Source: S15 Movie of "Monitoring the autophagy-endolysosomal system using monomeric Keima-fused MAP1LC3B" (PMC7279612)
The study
The authors made transgenic mice expressing LC3B, a protein of autophagosome membranes, fused to the pH-sensitive fluorescent protein mKeima, and test whether it can report on the autophagy-endolysosomal system in mice and in cultured mouse embryonic fibroblasts.

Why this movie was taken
It is one of a set of medium changes with or without chloroquine (CQ, 50 µM), a drug that inhibits lysosomal degradation. Living mKeima-LC3B fibroblasts were kept 60 min in nutrient-rich medium (DMEM) + CQ, then switched to starvation medium (EBSS) without CQ. The exact moment of the switch is not given. Single panel, merged confocal image (2 z-planes): green is mKeima excited at 458 nm (neutral pH signal), red is mKeima excited at 561 nm (acidic pH signal); overlap looks yellow to orange. The caption says one image every 5 s; the printed clock runs from 0 to 05:41 (read as min:s), and many of the file's frames are repeats. Scale bar 20 µm.

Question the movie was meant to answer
Does the balance of green and red mKeima-LC3B signal change after the switch from DMEM + CQ to EBSS, and if so when and where in the cells?

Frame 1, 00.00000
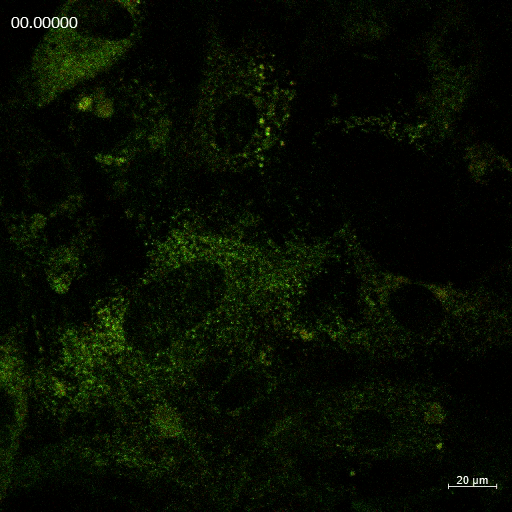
These fibroblasts carry mKeima-LC3B, a reporter of the autophagy route. In general, soluble LC3B is conjugated to lipid on growing autophagosome membranes, and the copies on the inner face are carried into lysosomes, where the V-ATPase pumps in protons. mKeima resists lysosomal proteases and shifts its excitation with pH, so 458 nm excitation favours reporter in neutral surroundings and 561 nm excitation favours reporter in acidic ones. Chloroquine, a weak base, is trapped in lysosomes, buffers their lumen and impairs autophagosome-lysosome fusion. Replacing it with EBSS should let lysosomes re-acidify, while amino acid loss lowers mTORC1 activity and promotes new autophagosomes. The experiment combines both changes.

At this point the neutral-pH signal dominates. The reporter fills the cytoplasm as fine grains, or almost evenly in one bright cell, and is weak in the nuclei, while expression varies between cells. One cell has discrete puncta clustered beside its nucleus, and a few larger bodies lie elsewhere; many give both signals, so they are probably autophagic or endolysosomal compartments of intermediate pH or mixed content. Few structures are predominantly acidic. That fits lysosomes still neutralised by chloroquine, but without an untreated view the frame cannot prove it.

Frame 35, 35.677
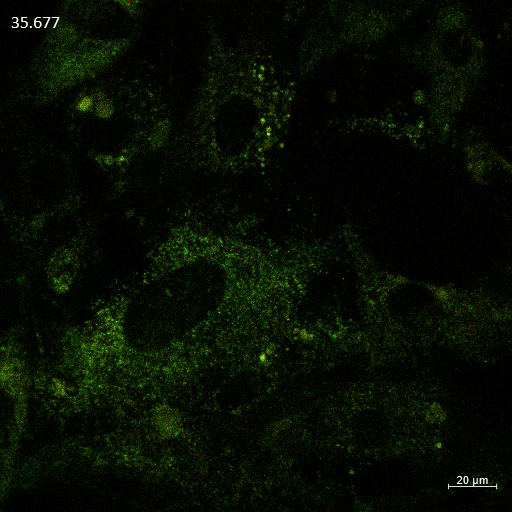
The reporter's pH balance has not visibly shifted: the neutral-pH signal still dominates the cytoplasm, and the puncta beside one nucleus keep both signals and nearly the same arrangement. These compartments are therefore neither clearly re-acidifying nor travelling far within about 35 s. If the switch to EBSS has already happened, lysosomal chloroquine has probably not yet washed out enough to show.

The cells change little through 25 s, then their appearance alters by 35.7 s. The large central cell's nucleus becomes a sharply bounded, reporter-poor oval, and a compact body carrying both signals brightens nearby, while the evenly labelled cell dims and its nucleus blurs. Such opposite changes in separate cells most likely reflect a different optical depth, possibly from disturbance during medium exchange, rather than reporter leaving nuclei or a new autophagosome forming. The clearer nucleus does support the earlier reading that this reporter is mainly cytoplasmic.

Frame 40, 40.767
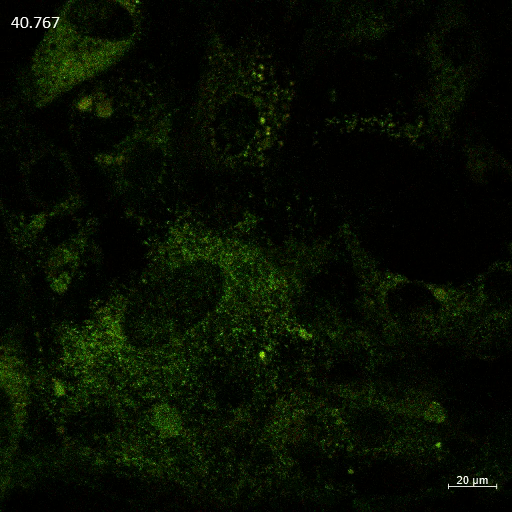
The reporter's pH balance still shows no convincing shift toward acid: neutral-pH signal dominates the cytoplasm, and no new population of mainly acidic puncta appears. mKeima itself responds to pH quickly, so if EBSS is already present, the slower steps are probably chloroquine leaving the lysosomes and the V-ATPase restoring the proton gradient.

The cells largely reverse their earlier change within 5 s. The evenly labelled cell regains bright cytoplasm and a sharply outlined, reporter-poor nucleus, while the large central cell's nucleus blurs again. This strengthens the optical-depth explanation, because LC3B is unlikely to leave one nucleus and enter another so quickly. The perinuclear puncta of the neighbouring cell look fewer and dimmer, but that cannot be read as lysosomal degradation or loss while the depth is shifting. The compact body near the central nucleus stays bright with both signals, so it is a persistent compartment, still without clear acidification.

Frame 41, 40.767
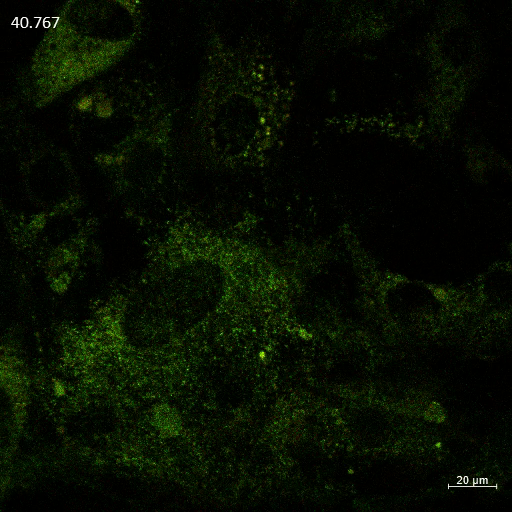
The cells show no new behaviour here: the clock still reads 40.767 and every punctum and nuclear outline is the same, so this is a repeat of the same image and no biological time has passed. It therefore says nothing about whether the compartments are stable, whether chloroquine is washing out or whether starvation has begun to induce autophagosomes.

The state at this time point stands as described. The reporter is mostly in neutral surroundings in the cytoplasm, and the perinuclear puncta and larger bodies still carry both signals, with no clear population of mainly acidic lysosomes. Whether those mixed compartments re-acidify can only be judged from later clock times.

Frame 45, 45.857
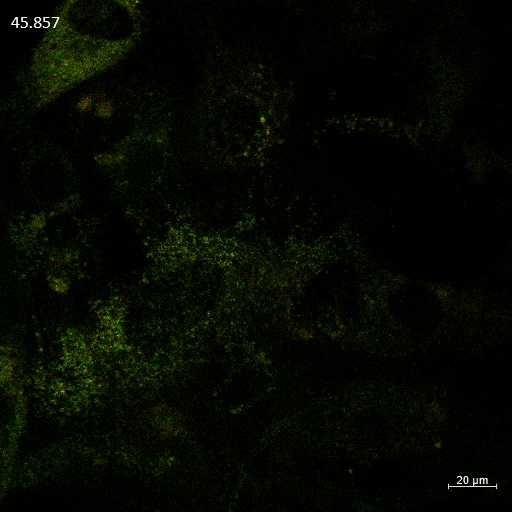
The reporter's balance now leans toward the acidic signal for the first time, and it does so throughout the sheet. Neutral-pH signal falls by about 40%, acidic signal by about a quarter. The brighter of the paired larger bodies below the evenly labelled cell keeps its place and reaches about equal signals, and a rounded body in the lower part of the central cell, mainly neutral before, becomes dim and mixed. Lysosomes re-acidifying as chloroquine leaves would produce this.

The evenly labelled cell's diffuse cytoplasm shifts by about as much as the neighbour's perinuclear puncta, with its acidic signal rising while its neutral signal falls. Dimming alone cannot do that, but cytosolic LC3B should not meet lysosomal pH, so the response is not confined to lysosomes and may include a fall in cytosolic pH. Elsewhere most of the sheet dims and the large central nucleus loses its outline, so the depth is probably changing again and may exaggerate the lean.

The compact body near that nucleus fades to a faint mixed spot in the same place. It probably slipped partly out of the focal plane; degradation within 5 s is unlikely.

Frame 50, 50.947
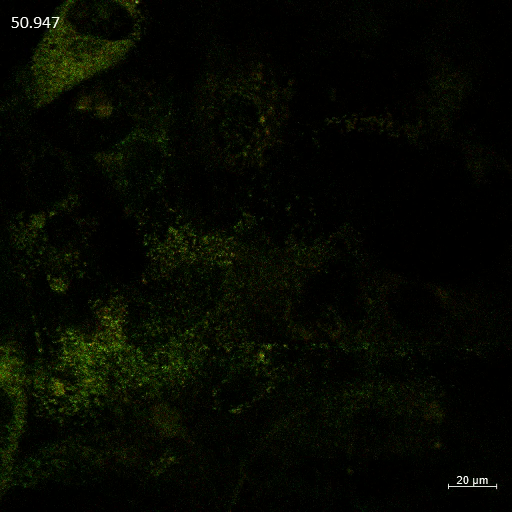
The cells still give no secure sign that the shift belongs to their lysosomes. In the evenly labelled cell, the cytoplasm leans further toward the acidic signal, and the perinuclear puncta of its neighbour become dimmer and slightly more acidic. Yet the sheet's lower cells brighten, more in neutral-pH than in acidic signal. The boundary between these behaviours is a straight line running across several cells, which no cell border or organelle would produce, so the specimen or focus probably jumped partway through the scan, perhaps during medium exchange.

This weakens a purely lysosomal reading: the diffuse reporter shifts along with the puncta, although cytosolic LC3B should not meet lysosomal pH. A real fall in cytosolic pH cannot be excluded, but it would not explain the straight boundary.

The compact body near the central nucleus, reduced to a faint spot 5 s ago, brightens again just below that line, still with both signals. It is the same persistent compartment returning to focus, not a new autophagosome.

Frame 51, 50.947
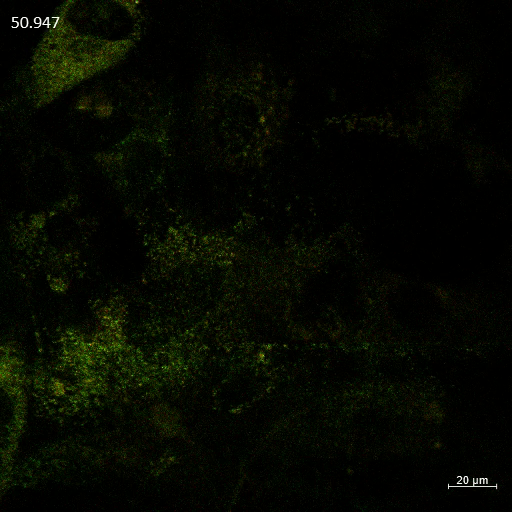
The cells did nothing measurable here: the clock still reads 50.947, and every punctum, nuclear outline and patch of cytoplasm is unchanged, so this is the same image shown again. It adds no support for re-acidification, and the unchanged compartments cannot be taken as evidence that chloroquine is still holding lysosomal pH up.

The open question is whether the lean toward acidic signal in the upper cells belongs to lysosomes or to whole cells. If lysosomes are regaining their proton gradient, puncta should move toward the acidic signal while the diffuse cytosolic reporter around them stays neutral, and the difference should persist once the focal depth settles. So far the diffuse reporter and the puncta have shifted together, so a local lysosomal response remains unproven.

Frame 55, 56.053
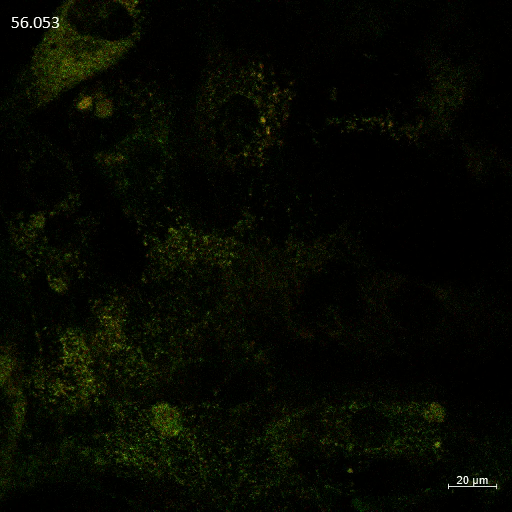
The whole sheet leans a little further toward the acidic signal, and the perinuclear compartments do not yet separate from cytosol as re-acidifying lysosomes should. The evenly labelled cell's neighbour shows sharp puncta again with a slightly stronger acidic share, but the evenly labelled cytoplasm moves by the same proportion. The row of puncta to their right brightens without becoming more acidic. Chloroquine washing out could contribute, but the puncta already carried both signals at the start, so returning focus explains much of their reappearance.

The larger bodies disagree. The paired bodies below the evenly labelled cell both come back brighter with nearly equal signals. The rounded lower body regains strong neutral-pH signal and is slightly less acidic than 5 s ago, so its earlier shift partly depended on focus. At roughly 10 µm it far exceeds a typical autophagosome, and may be a swollen compartment or a rounded cell fragment.

The lower sheet still changes along a straight line, and the compact body below the former line has faded, so focal depth is probably still unsettled.

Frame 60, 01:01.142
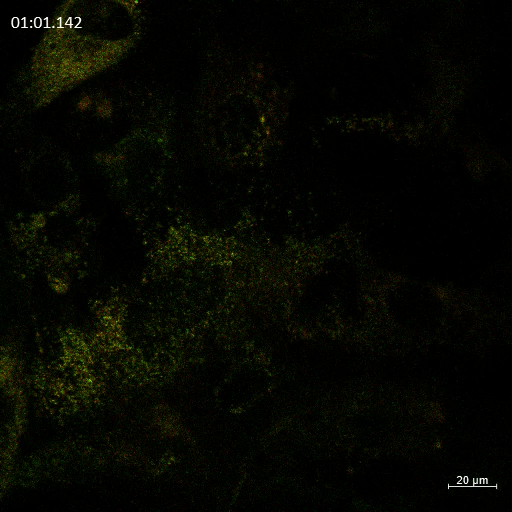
The acidic lean keeps growing, so the cells have probably begun a real shift in pH balance rather than a passing flicker. The neighbour's perinuclear puncta fade in both signals, but they lose more neutral-pH than acidic signal and become more acidic overall, as does the row to their right. That is the direction expected of lysosomes regaining protons. The evenly labelled cytoplasm shifts as well: it stays well in view while its acidic signal rises and its neutral signal edges down, until the two are nearly equal. Lysosomes alone would not produce that, so cytosolic pH may be falling too.

The rounded lower body goes dim and blurred and reaches equal signals, about twice its starting balance, and the paired bodies dim with a clear acidic lean. Loss of focus adds something here. In the study's companion movie of a DMEM-to-DMEM change, cells dim in a similar way, but their balance leans only by roughly 10-25%, much less than here.

A reporter-poor nucleus with a few mixed puncta at its rim appears in the lower centre as neighbouring grainy cytoplasm fades, consistent with a new depth.

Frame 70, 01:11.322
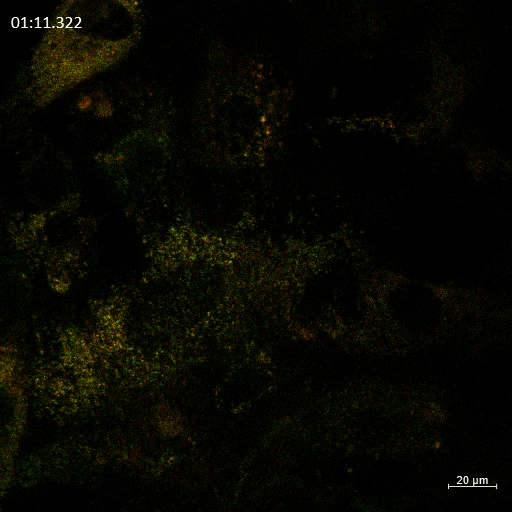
The cells continue a steady shift toward the acidic signal, now with the main structures largely holding their outlines. Neutral-pH signal falls again by 01:06, while the sheet dims; by 01:11 the acidic signal has strengthened. The puncta beside the evenly labelled cell's neighbour become sharper and more acidic, as does the row to their right, and one of the paired larger bodies brightens in acidic signal. Lysosomes would do this as chloroquine leaves and V-ATPase pumping restores their proton gradient.

Loss of focus cannot be the main cause, since these compartments sharpen as they shift. The response is still not specific to lysosomes: the evenly labelled cytoplasm now also gives more acidic than neutral signal, the sheet's grainy reporter follows, and even the dim neighbouring cell, though still neutral-leaning, moves in the same direction. mKeima could report a modest fall in cytosolic pH, perhaps from the medium change, and uneven depth could add to it. Persistence will be the test.

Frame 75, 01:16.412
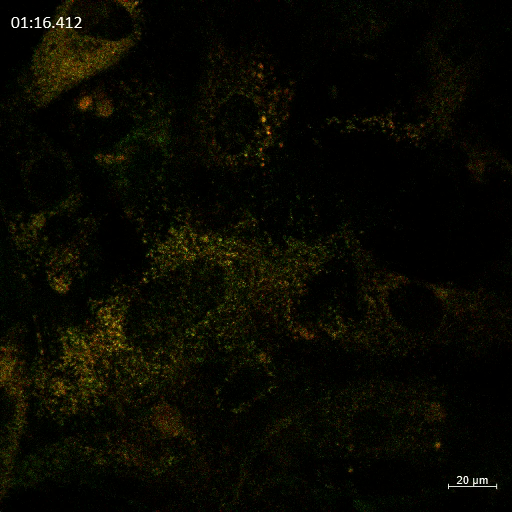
The acidic lean persists and deepens slightly across cells and compartments together. The puncta beside the nucleus of the evenly labelled cell's neighbour stay in place, and more of them stand out with a strong acidic component. Both of the paired larger bodies lean acidic. A short cluster beside the dim neutral-leaning cell shifts toward acid while that cell's diffuse reporter holds still, the one clear local difference in this step. V-ATPase pumping as chloroquine leaves would explain it, although many puncta still carry both signals, so any acidification is incomplete or uneven.

The rounded lower body becomes clearer and more acidic at once, which argues against lost focus as the source of its lean. Several nuclei are also better outlined, however, so improved focus may be revealing some of these puncta. The evenly labelled cytoplasm edges further toward acid rather than returning to neutral, so the response as a whole remains cell-wide, as a cytosolic pH fall would make it.

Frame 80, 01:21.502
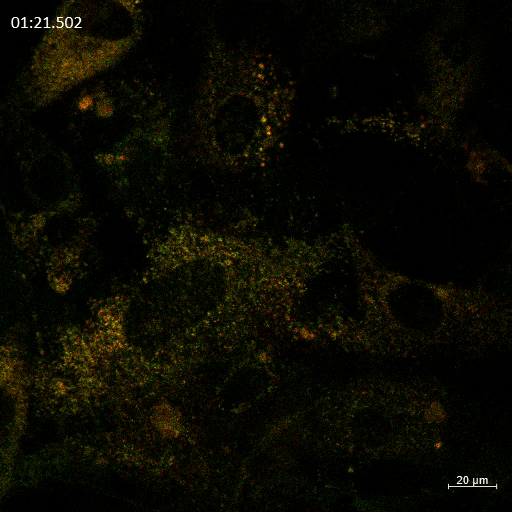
The acidic lean has now been building for about 35 s, since 45.857, and compact bodies in several separate cells strengthen in it, as expected if their lumens are losing chloroquine. The drug crosses membranes mainly as an uncharged base, so each molecule that leaves sheds its protons into the lumen, adding to V-ATPase pumping. The rounded lower body brightens in both signals and keeps its acidic lean, one of the paired bodies strengthens in acidic signal, and bodies at the margins of two cells further right become clearly more acidic.

The rate of change is uneven. The puncta beside the neighbour's nucleus keep their places and their mixed-to-acidic signal, and the row to their right and the other paired body barely move, so these have nearly reached their new balance while the marginal bodies are still shifting. The evenly labelled cytoplasm leans further acidic, and so does the dim neighbouring cell. Lysosomal recovery alone would not explain that; a cytosolic pH fall remains the simplest addition, with an optical change in the excitation balance also possible.

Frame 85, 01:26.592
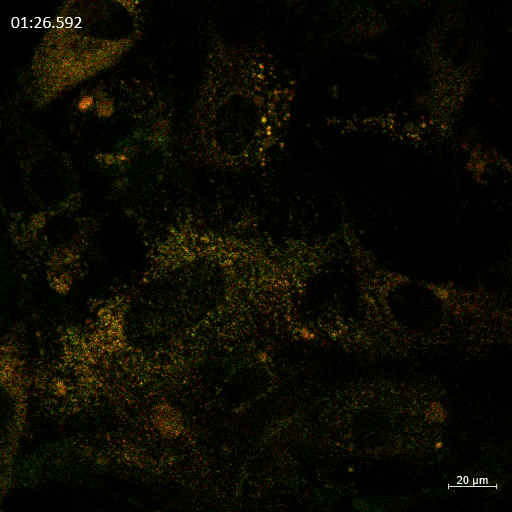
The shift slows, and compartments and cytosol still do not separate as purely lysosomal re-acidification would require. The evenly labelled cytoplasm keeps the acidic-leaning balance it had 5 s ago, while the brighter of the paired bodies beneath it, the large rounded lower body and the rounded body in the lower right cell each lean slightly further toward acid. Those steps are close to the frame-to-frame flicker of such small structures, so they do not establish a local response.

Individual compartments still differ. Among the puncta beside the neighbour's nucleus, several small ones lean acidic, but one of the brightest stays mixed, and the short cluster remains near equal signals. Chloroquine is probably leaving at different rates, or some compartments have not fused with active lysosomes. The dim neighbouring cell's diffuse reporter, the least acidic in view, still drifts toward acid.

Dim, larger round bodies become clearer among those perinuclear puncta. They could be chloroquine-swollen endolysosomes, but a small focus change may simply have revealed them.

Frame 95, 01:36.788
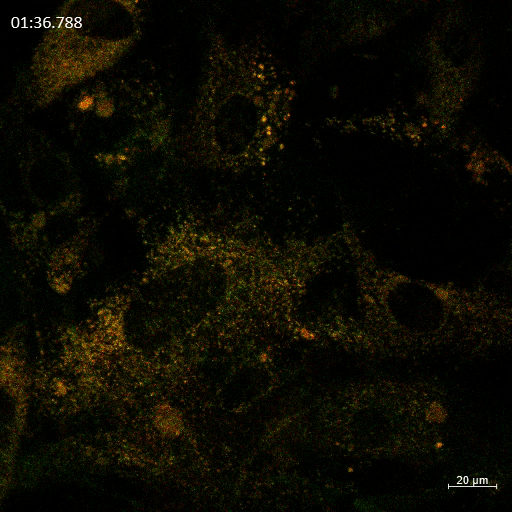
The acidic lean deepens and spreads through compartments and cytoplasm alike. By 01:36 the evenly labelled cytoplasm, much of the sheet's grainy reporter and the puncta have nearly reached a common new state, with two to three times their starting acidic share. A fall in cytosolic pH therefore still competes with re-acidification as the main cause, and the two may occur together.

Some compartments do behave as lysosomes regaining protons should. The compact body near the central nucleus, which lies at the rim of the lower-centre nucleus and was bright and mainly neutral at 35.677 and 40.767, is back in the same place and becomes clearly acidic-leaning by 01:31. Following one compartment through the change shows that existing bodies shift, rather than being replaced by new acidic ones. The right end of the row also leans more acidic, while the second paired body, the short cluster and the brightest perinuclear puncta change little, so the response is patchy.

The puncta stay largely in place, and no new population of neutral puncta shows starvation-induced autophagosomes, which usually need minutes to accumulate.

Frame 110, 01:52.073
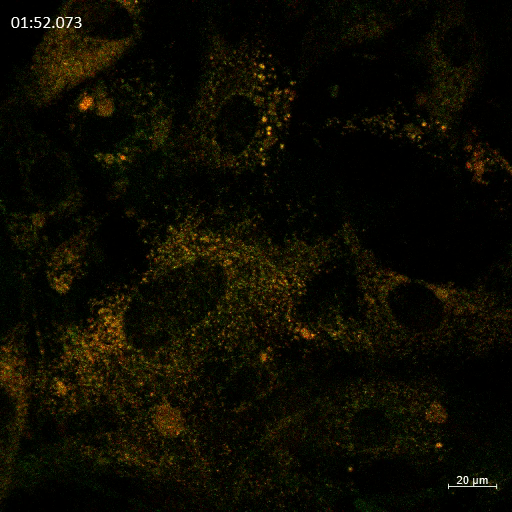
The cells hold a partial acidic shift rather than deepening it much, as if they had reached an intermediate balance. Nuclear outlines and puncta are largely in place, so a passing focus jump cannot be the sole cause.

The larger bodies keep or slightly strengthen the acidic signal: the brighter paired body and the large rounded lower body remain clearly acidic-leaning, and the cluster at the far right margin brightens in it. The compact body at the lower-centre nucleus also stays acidic-leaning, so its turn was not a flicker. Only the puncta at the right end of the row look less acidic. Small puncta hold few reporter molecules, so that may be noise, or chloroquine may be leaving unevenly.

The evenly labelled cytoplasm keeps its brightness and its acidic-leaning balance, now almost three times its starting balance. This diffuse signal has shifted as strongly as most compartments, so the lasting change includes the cytosol, or vesicles too small to resolve there. No new neutral puncta indicate starvation-induced autophagosomes.

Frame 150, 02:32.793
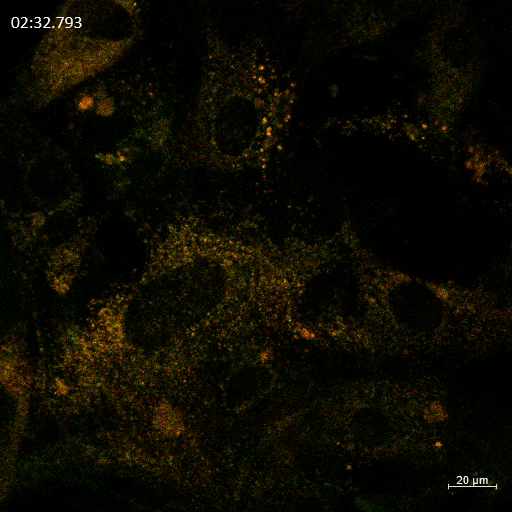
The cells stay near the partial acidic shift they reached by about 01:36, but some compartments now creep further while the diffuse cytoplasm does not. The puncta beside the neighbour's nucleus and the row to their right gain a slightly larger acidic share, while one of the brightest perinuclear puncta stays mixed. That is the pattern expected if V-ATPase pumping is slowly outpacing the remaining chloroquine at different rates in different lysosomes.

The larger bodies change little: the brighter paired body, the rounded lower body, the right-margin cluster and the body at the lower-centre nucleus keep their lean. The evenly labelled cytoplasm keeps both its balance and its brightness. Bleaching is therefore an unlikely cause of the shift, because the brightest diffuse reporter is scarcely fading under the same illumination. The slow creep is small, however, and the grainy cytoplasm around those perinuclear puncta shares it, so it may belong to that cell rather than to its lysosomes alone.

Puncta largely keep their places, and no new neutral ones appear. Starvation-induced autophagosome formation is therefore not yet visible, although the unknown switch time leaves its delay uncertain.

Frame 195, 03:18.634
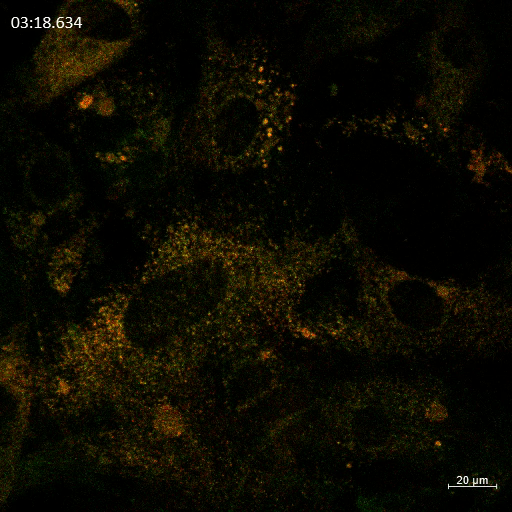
The cells hold their partial acidic shift without reaching a mainly acidic state. Small compartments still differ in balance: the short cluster resolves into separate puncta with slightly more acidic than neutral signal, while nearby diffuse reporter stays neutral-leaning, and the puncta beside the neighbour's nucleus range from mixed to acidic. None of them makes a step larger than its usual flicker over these 45 s. Residual chloroquine, or incomplete fusion with active lysosomes, could hold such compartments at intermediate pH.

The brighter paired body, right-margin cluster and large rounded lower body stay acidic-leaning without further gain. The evenly labelled cytoplasm holds its brightness and balance, so the cell-wide part of the shift is lasting and bleaching does not explain it.

One right-hand nucleus gradually sharpens as the lower-centre nuclear rim fades, probably from slow depth drift or cell-shape change; small changes in puncta therefore need caution. Most puncta keep their places, and no accumulation of new neutral puncta indicates starvation-induced autophagosomes yet.

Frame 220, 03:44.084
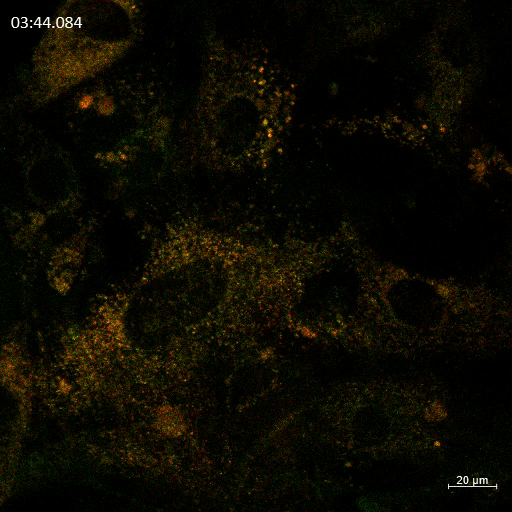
The cells remain in their partial acidic shift with little net change: most compartments seem to be at a plateau rather than continuing to regain protons. The second paired body leans slightly further toward acid, while the right-margin cluster, the large rounded lower body and the short cluster keep the balance they had at 03:18. V-ATPase pumping may be roughly balanced by proton leak and residual chloroquine.

The body at the lower-centre nucleus loses acidic signal by about 03:29 and stays dimmer and more mixed. Slow drift out of focus is likelier than a pH rise, since that nucleus's rim and the large central nucleus also change in clarity.

The evenly labelled cytoplasm keeps its acidic-leaning balance and its brightness, so a cell-wide contribution persists and bleaching is unlikely to be its cause. Puncta keep their places, and no new neutral ones reveal starvation-induced autophagosomes.

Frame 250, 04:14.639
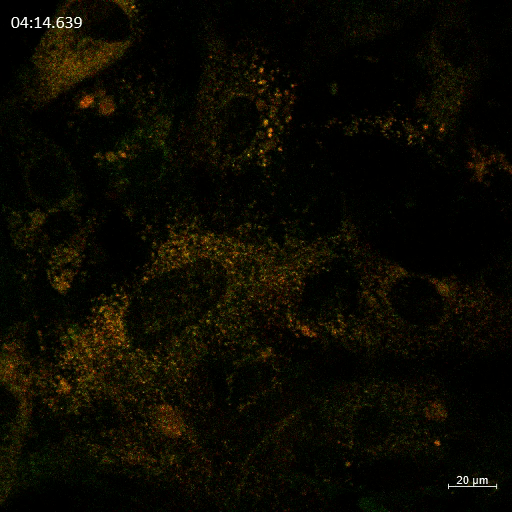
The cells hold their partial acidic shift, and some compact bodies move a little further. The brighter paired body and several puncta beside the neighbour's nucleus lean more toward acid, and the small bright body in the lower right cell and the right-margin cluster may do so too. The evenly labelled cytoplasm keeps its balance, and the dim neighbouring cell's diffuse reporter stays neutral-leaning. That contrast fits lysosomes slowly regaining protons as chloroquine leaves. The rise in the puncta-bearing cell exceeds its usual flicker; the others are too noisy to judge singly.

The grainy reporter around the large central nucleus dims very slightly, as do the paired bodies, while the evenly labelled cytoplasm does not. Slow depth drift explains this better than LC3B degradation within 30 s, and it could add to the apparent lean of bodies that are leaving focus. Puncta mostly keep their places, and no new neutral ones accumulate, so starvation-induced autophagosome formation is still not visible.

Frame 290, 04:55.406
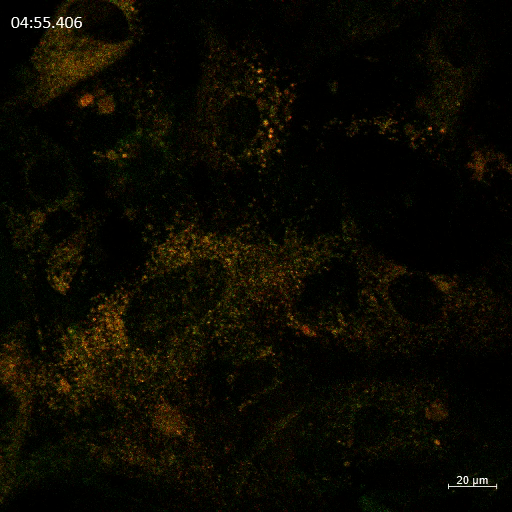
The cells show almost no further acidification over these 40 s and keep the partial acidic shift. The brighter paired body, the large rounded lower body, the right-margin cluster and the puncta beside the neighbour's nucleus all hold the balance they had at 04:14; only the small body in the lower right cell moves back toward mixed, so its extra lean did not last. A balance between V-ATPase pumping, proton leak and leftover chloroquine could hold lysosomes here, but the movie cannot test it.

The short cluster beside the dim neighbouring cell loses a little signal in place and the sheet as a whole dims by only a few percent, while the evenly labelled cytoplasm does not fade. Slow depth drift is therefore likelier than bleaching or LC3B degradation. Most puncta keep their places, and no build-up of new neutral ones indicates starvation-induced autophagosomes.

